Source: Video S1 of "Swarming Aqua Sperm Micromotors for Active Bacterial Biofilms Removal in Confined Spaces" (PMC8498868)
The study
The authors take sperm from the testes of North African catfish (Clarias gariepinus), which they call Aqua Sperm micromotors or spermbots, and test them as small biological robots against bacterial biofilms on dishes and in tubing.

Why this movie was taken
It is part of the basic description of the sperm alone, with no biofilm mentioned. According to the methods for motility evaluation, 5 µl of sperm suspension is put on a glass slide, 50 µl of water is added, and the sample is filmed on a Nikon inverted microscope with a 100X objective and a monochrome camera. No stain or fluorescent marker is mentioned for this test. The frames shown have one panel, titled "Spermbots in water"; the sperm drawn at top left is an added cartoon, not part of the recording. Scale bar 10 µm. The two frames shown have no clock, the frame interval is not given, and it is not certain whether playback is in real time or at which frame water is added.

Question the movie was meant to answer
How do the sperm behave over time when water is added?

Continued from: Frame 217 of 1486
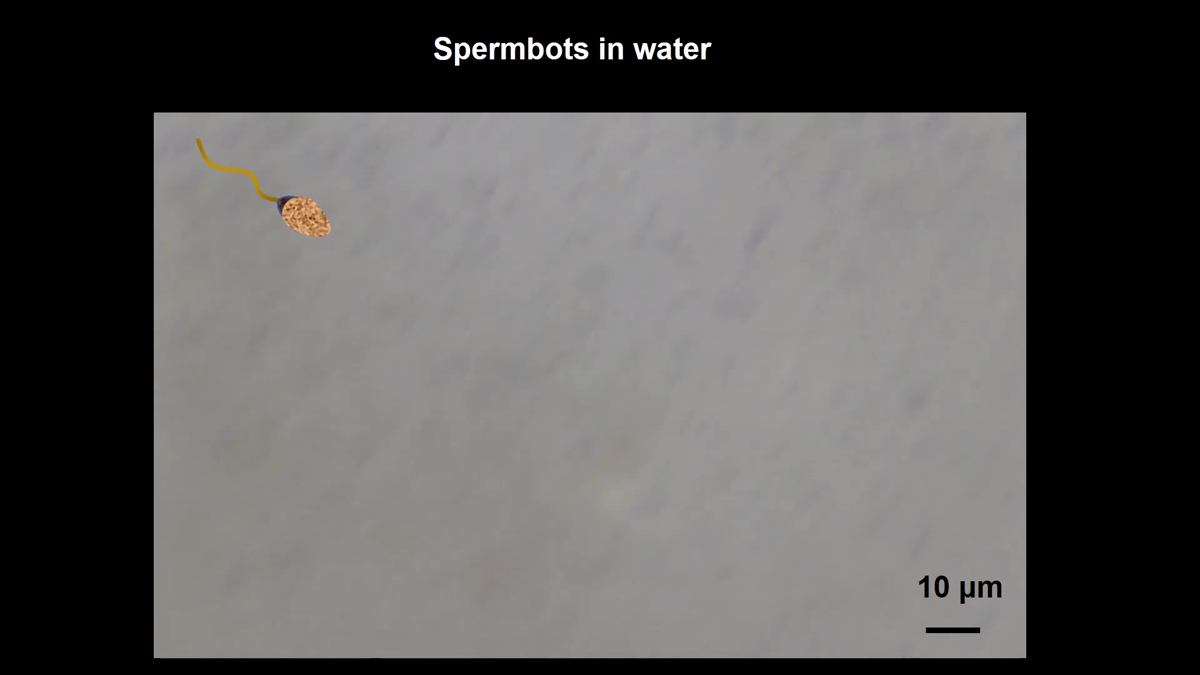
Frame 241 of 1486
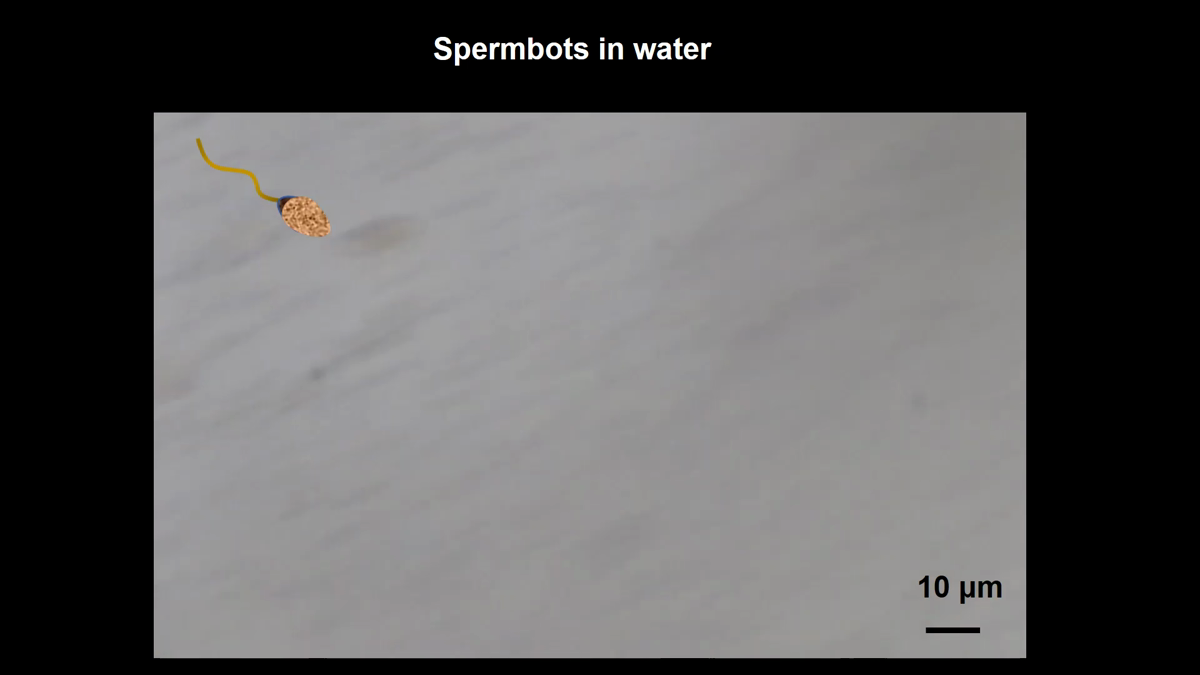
The sperm hold together as a layer that is moved as a whole, with no independent swimming evident in the heads that can be followed. At frame 221 the streaks give way to compact heads, while several larger bodies, probably other testicular cells or debris, reappear about 50 µm away with nearly the same spacing. That common shift follows the streak slant, so slide movement or bulk flow best explains the streaks.

From about 225 to 233, recognizable heads keep their spacing and drift with a nearby larger cell by only a few micrometres. Fast flagellar swimming would scatter neighbours, so these sperm are probably quiescent or stuck, perhaps not yet sensing low osmolality; weak beating cannot be excluded.

By 237 the layer streaks again, and by 241 at a shallower slant. A small smudge on the right sits where it did at 217, so it is probably dirt in the optics, not a sperm.

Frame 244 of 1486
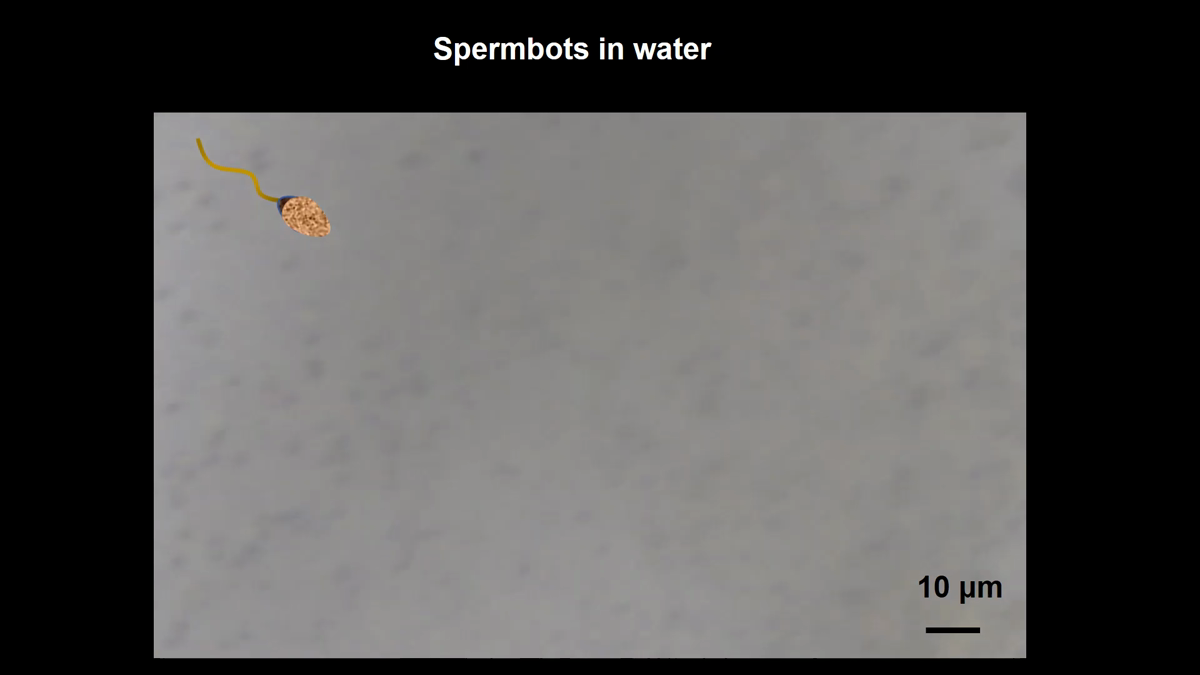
The sperm stop being carried together, but they still show no readable swimming response. Within three frames the long parallel streaks give way to faint, compact heads about 3–4 µm across, scattered mostly toward the sides. Flagellar beating would not start and stop in unison along one shared line, so this supports slide movement or bulk flow as the cause of the streaks.

The larger smeared body at upper left is gone, so the layer was probably carried on to a different area, although defocus could also hide it. The heads look sparser than before the movement, but contrast is low, so this is not evidence that sperm dispersed, were diluted or lysed.

Two small smudges, one left of centre and one on the right, keep their places while the cells shift. This makes dirt in the optics likelier than the stuck cells I allowed for earlier. Osmotic activation remains untested.

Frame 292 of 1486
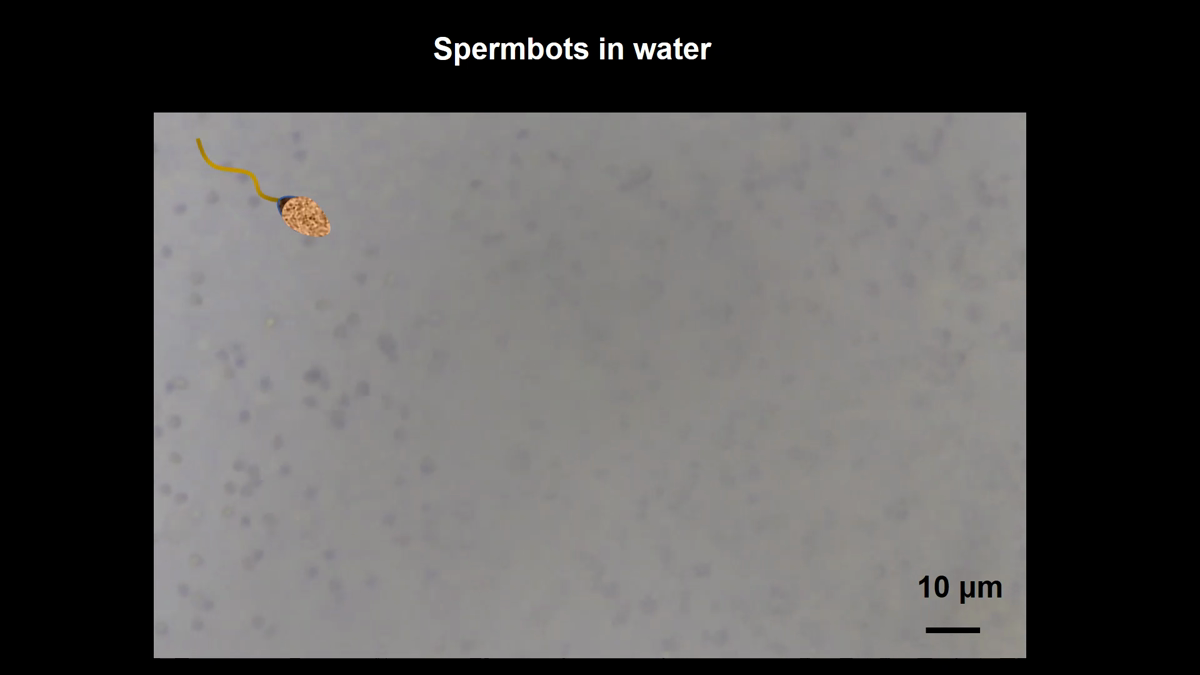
The sperm that can be followed behave as passive, intact cells, carried slowly together rather than swimming. From about frame 252, compact heads roughly 2–3 µm across sharpen, most clearly on the left, so much of the sparseness at frame 244 was defocus. A pair of heads and a bright out-of-focus spot can be followed through several views as they drift the same general way, the spot by roughly 14 µm. The shift comes in spurts, with near-pauses between, and is often shared, as gentle flow or slide movement would produce.

Neighbours change spacing by only a few micrometres. Sheared fluid, small depth changes or weak beating could do that; vigorous flagellar propulsion should scatter them, though the frame interval is unknown. These sperm are probably still held quiescent by high osmolality, with water not yet reaching them.

Near the left, several heads end close together in a darker clump, perhaps adhering or merely overlapping. There is no evident swelling or lysis.

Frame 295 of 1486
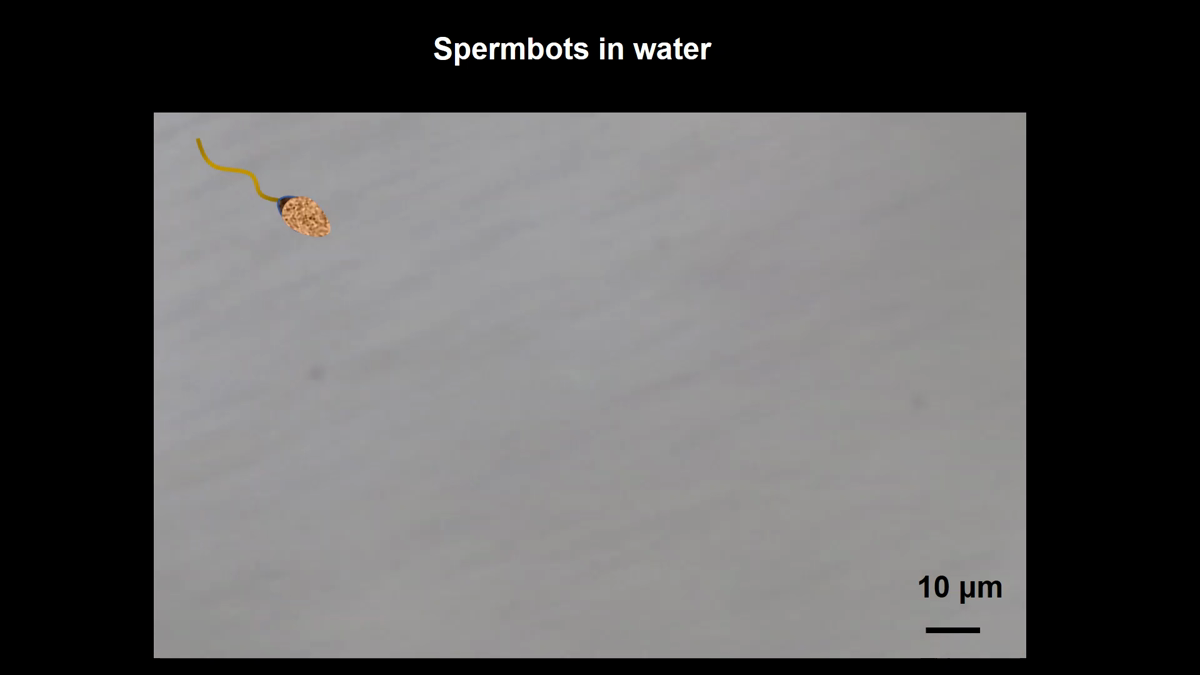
The sperm are swept along together again, and nothing suggests that their flagella drive it. Within three frames the separate heads give way to long, faint streaks, many well over 10 µm, sharing one shallow slant across the field. In other freshwater fish, activated sperm swim at roughly 100 µm/s and in varied directions, so a short exposure should smear each head by only a few micrometres. Slide movement, as in the earlier streaking, or a surge of fluid fits better. Added water could cause such a surge and lower osmolality, but the field brightens only modestly and no entering front is visible.

Two compact smudges hold their places while everything else streaks, which supports dirt in the optics. The left one coincides with the darkest body of the clump I suggested might be adhering sperm at frame 292, so that idea should be dropped. Blur hides the cells, leaving activation and lysis unreadable.

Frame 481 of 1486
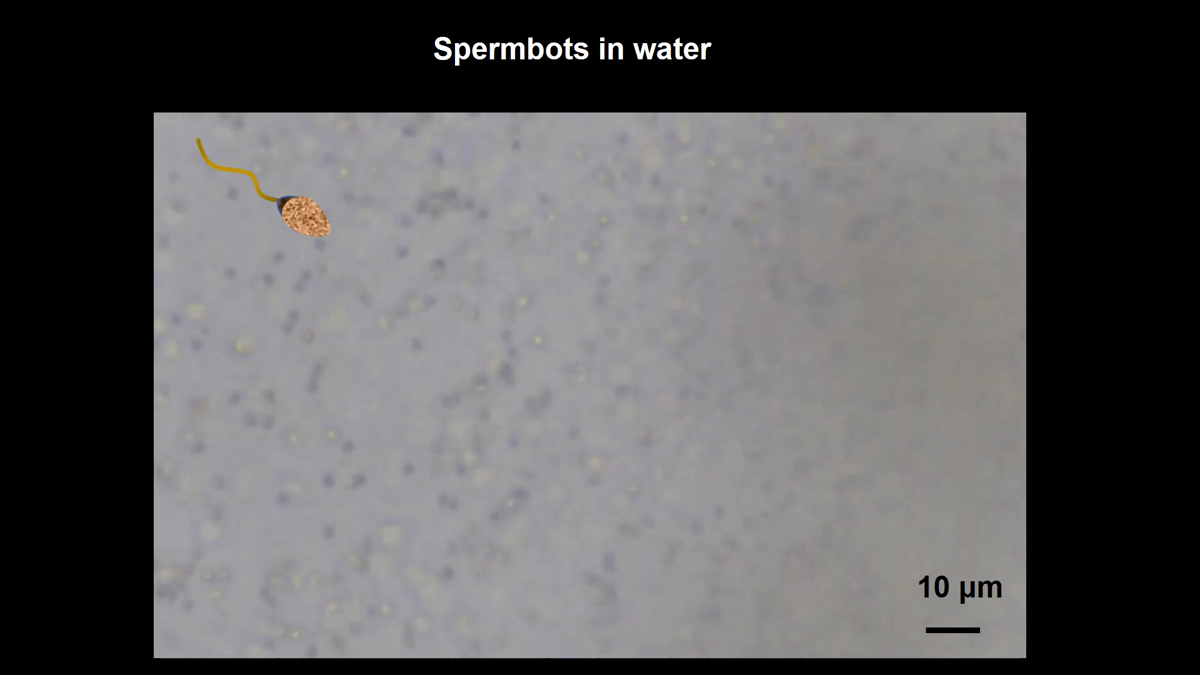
The sperm switch into vigorous swimming, the osmotic response the movie was made to show. When the layer reappears at frame 298, already in a new arrangement, some heads can still be followed; by about 331 hardly any can, even three frames apart. The share that still has a head within 1.5 µm of its old place falls from nearly half to about 15%, close to chance, and stays there. Yet the heads are sharper than before, so blur is not the reason.

Flow alone does not explain this. Larger cells, about 8–9 µm and flattened, probably red blood cells from the testis, act as passive tracers: until about 340 they tumble and mostly drift only 1–2 µm per three frames while sperm around them exchange completely. Bulk flow then strengthens, to about 6–7 µm per three frames near frame 400, but heads cannot be matched even after this shared drift is removed. The last large cell leaves by about 424.

Water probably mixed in around the streaking just before, since low osmolality activates Clarias sperm [PMC5955499], but its entry is not visible. From about 388 shading from the right hides heads there; that is not evidence of lysis. Flagella remain unresolved.

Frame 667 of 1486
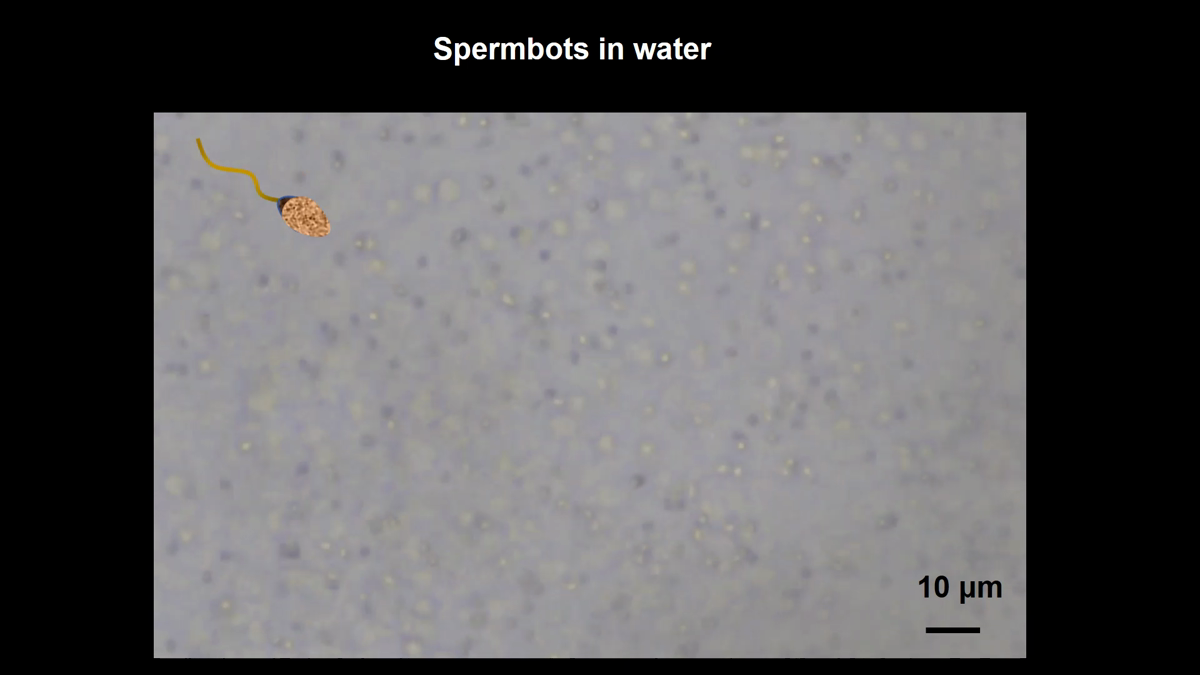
The sperm keep swimming so actively that hardly any head can be followed over even three frames. Only about 11–17% have a head within 1.5 µm of their old place, hardly above chance. Over the same period the shared drift falls from about 2 to 1 µm per three frames, so flow is dying away while the heads still exchange. That makes self-propulsion, driven by flagella too thin to resolve here, the better explanation. By about frame 650 slightly more heads stay recognizable, the first hint that the population may be slowing.

Heads hidden by the earlier shading were not lost. As the shadow shifts toward the lower right and largely clears, compact heads about 2–3 µm across reappear, first in the upper part of that area and then lower down, although incoming cells could have replaced some.

Bright spots now lie among dark heads across much of the field. They are probably sperm at slightly different depths, so cells swim through the fluid rather than in one settled layer, and some turnover must be heads entering and leaving focus. The heads show no obvious hypotonic swelling.

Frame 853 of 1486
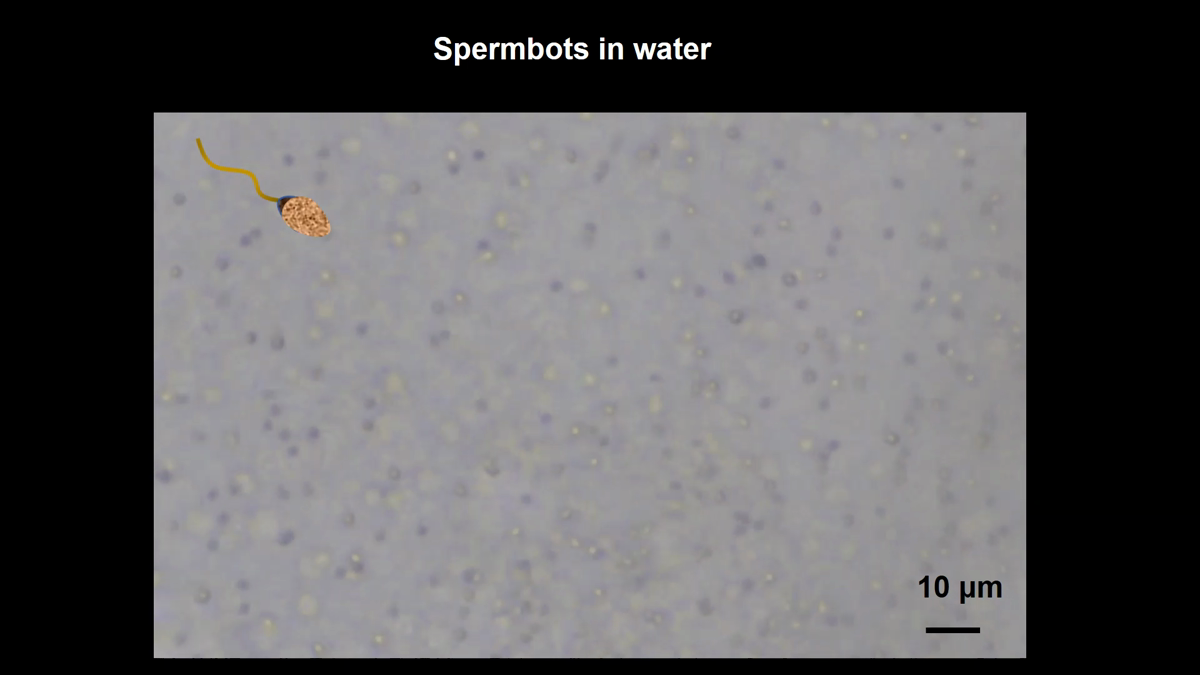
The sperm are still swimming, but the population is now clearly slowing. The share of heads that still has a head within 1.5 µm of its old place three frames later rises from about a quarter near frame 706 to 40% near 826, while the heads are no sharper. The fastest cells are still lost between views. Those slow enough to follow move up to about 1.5 µm per three frames relative to the rest, in all directions and often past neighbours that barely shift. The shared drift is only about 0.4–0.7 µm in the same time. Flow would carry neighbours together, so the independent movement is flagellar swimming, although the flagella themselves are not resolved.

In freshwater fish motility typically lasts only tens of seconds [PMC8430650]. Falling ATP probably limits the beat here as elsewhere, with hypotonic damage to the flagellum as another possible brake; the movie does not separate them.

Close pairs and small groups do not last, arguing against progressive clumping. Heads stay about 2–3 µm across with no obvious swelling or collective loss; brief fading on the right follows the shading there.

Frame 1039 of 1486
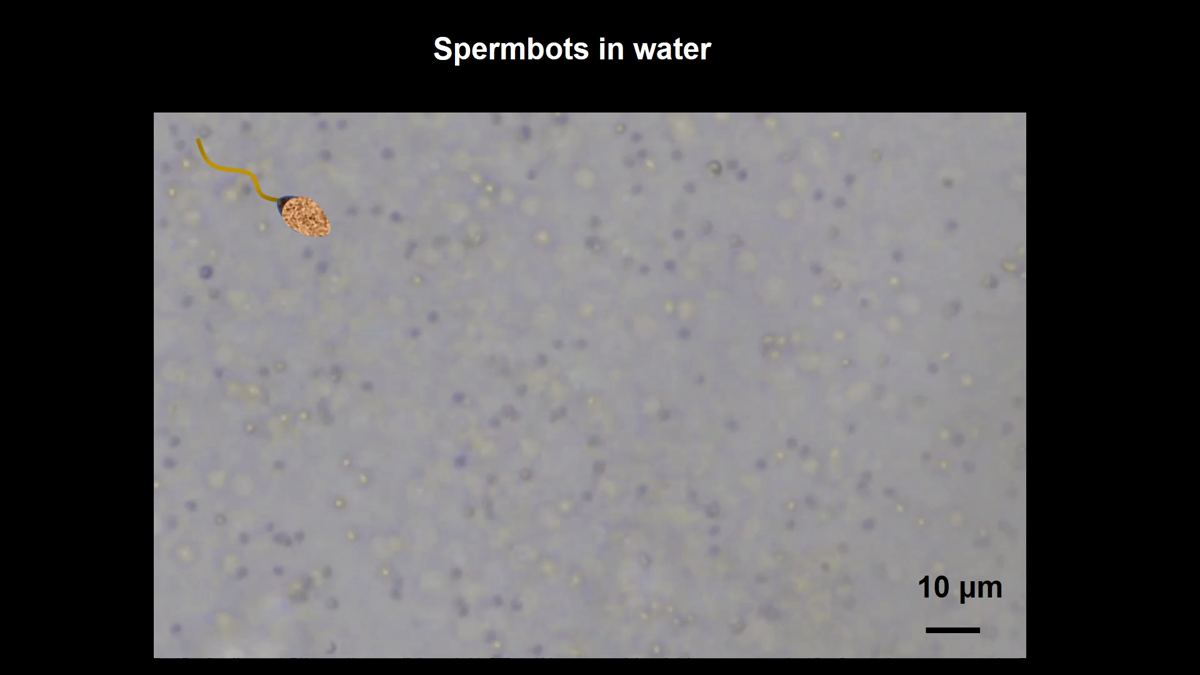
The sperm continue to slow, and the population is separating into cells that swim and cells that hardly move. About half to 60% of heads now have a head within 1.5 µm of their old place three frames later. Near frame 1000 shared drift is close to zero, yet about a third of the heads that can be followed travel more than 0.8 µm per three frames, along straight or gently curved paths pointing in all directions. Beside them, other heads, including bright out-of-focus ones, hold nearly still. Cells this close share the same fluid, so flow cannot explain the difference; the movers are swimming and the others have probably stopped, beat weakly or touch the glass.

This is the gradual, cell-by-cell loss of motility expected as ATP runs down in freshwater fish sperm, though ATP is not reported here and osmotic injury could contribute. Heads show no obvious swelling and their number no sustained fall, so gross hypotonic lysis is not what is stopping them. Pairs and short rows form and break up, so adhesion is not driving the slowdown either.

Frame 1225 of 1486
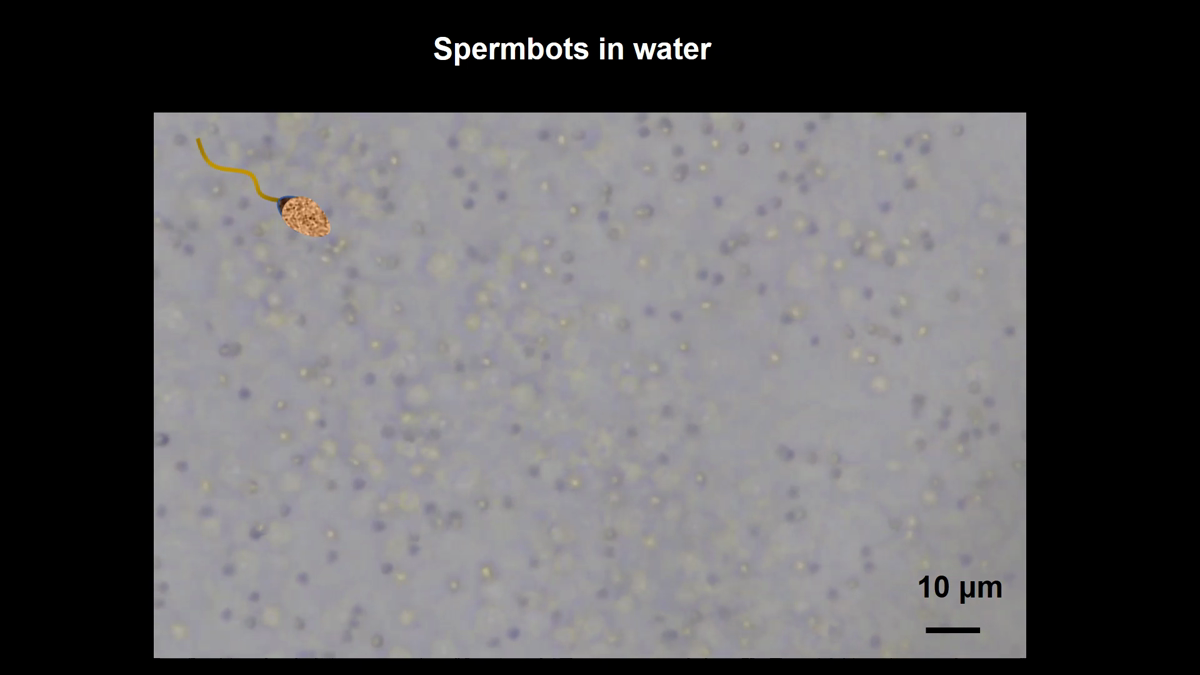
The sperm slow further, and most heads now stay close to where they were three frames before: about 57–69% over this interval, against about 10% by chance. A swimming minority persists. Near frame 1210 about 30% of the heads that can be followed exceed 0.8 µm per three frames, on smooth straight or curved paths in every direction, while the median is about 0.5 µm and shared drift is negligible. The fluid is nearly still, so these paths show propulsion by the cells themselves. Motility is therefore being lost unevenly, perhaps because sperm were activated at different moments or carry different ATP reserves; that is a guess.

Short chains and pairs of heads mostly come apart, so they are probably chance neighbours rather than adhering cells. Right of centre, heads stay relatively sparse in a pocket roughly 20–30 µm wide whose outline shifts. Slowing cells would refill such a gap less quickly, and poorer light and focus on that side may hide others. Heads show neither swelling nor sustained loss, so gross hypotonic damage is not evident.

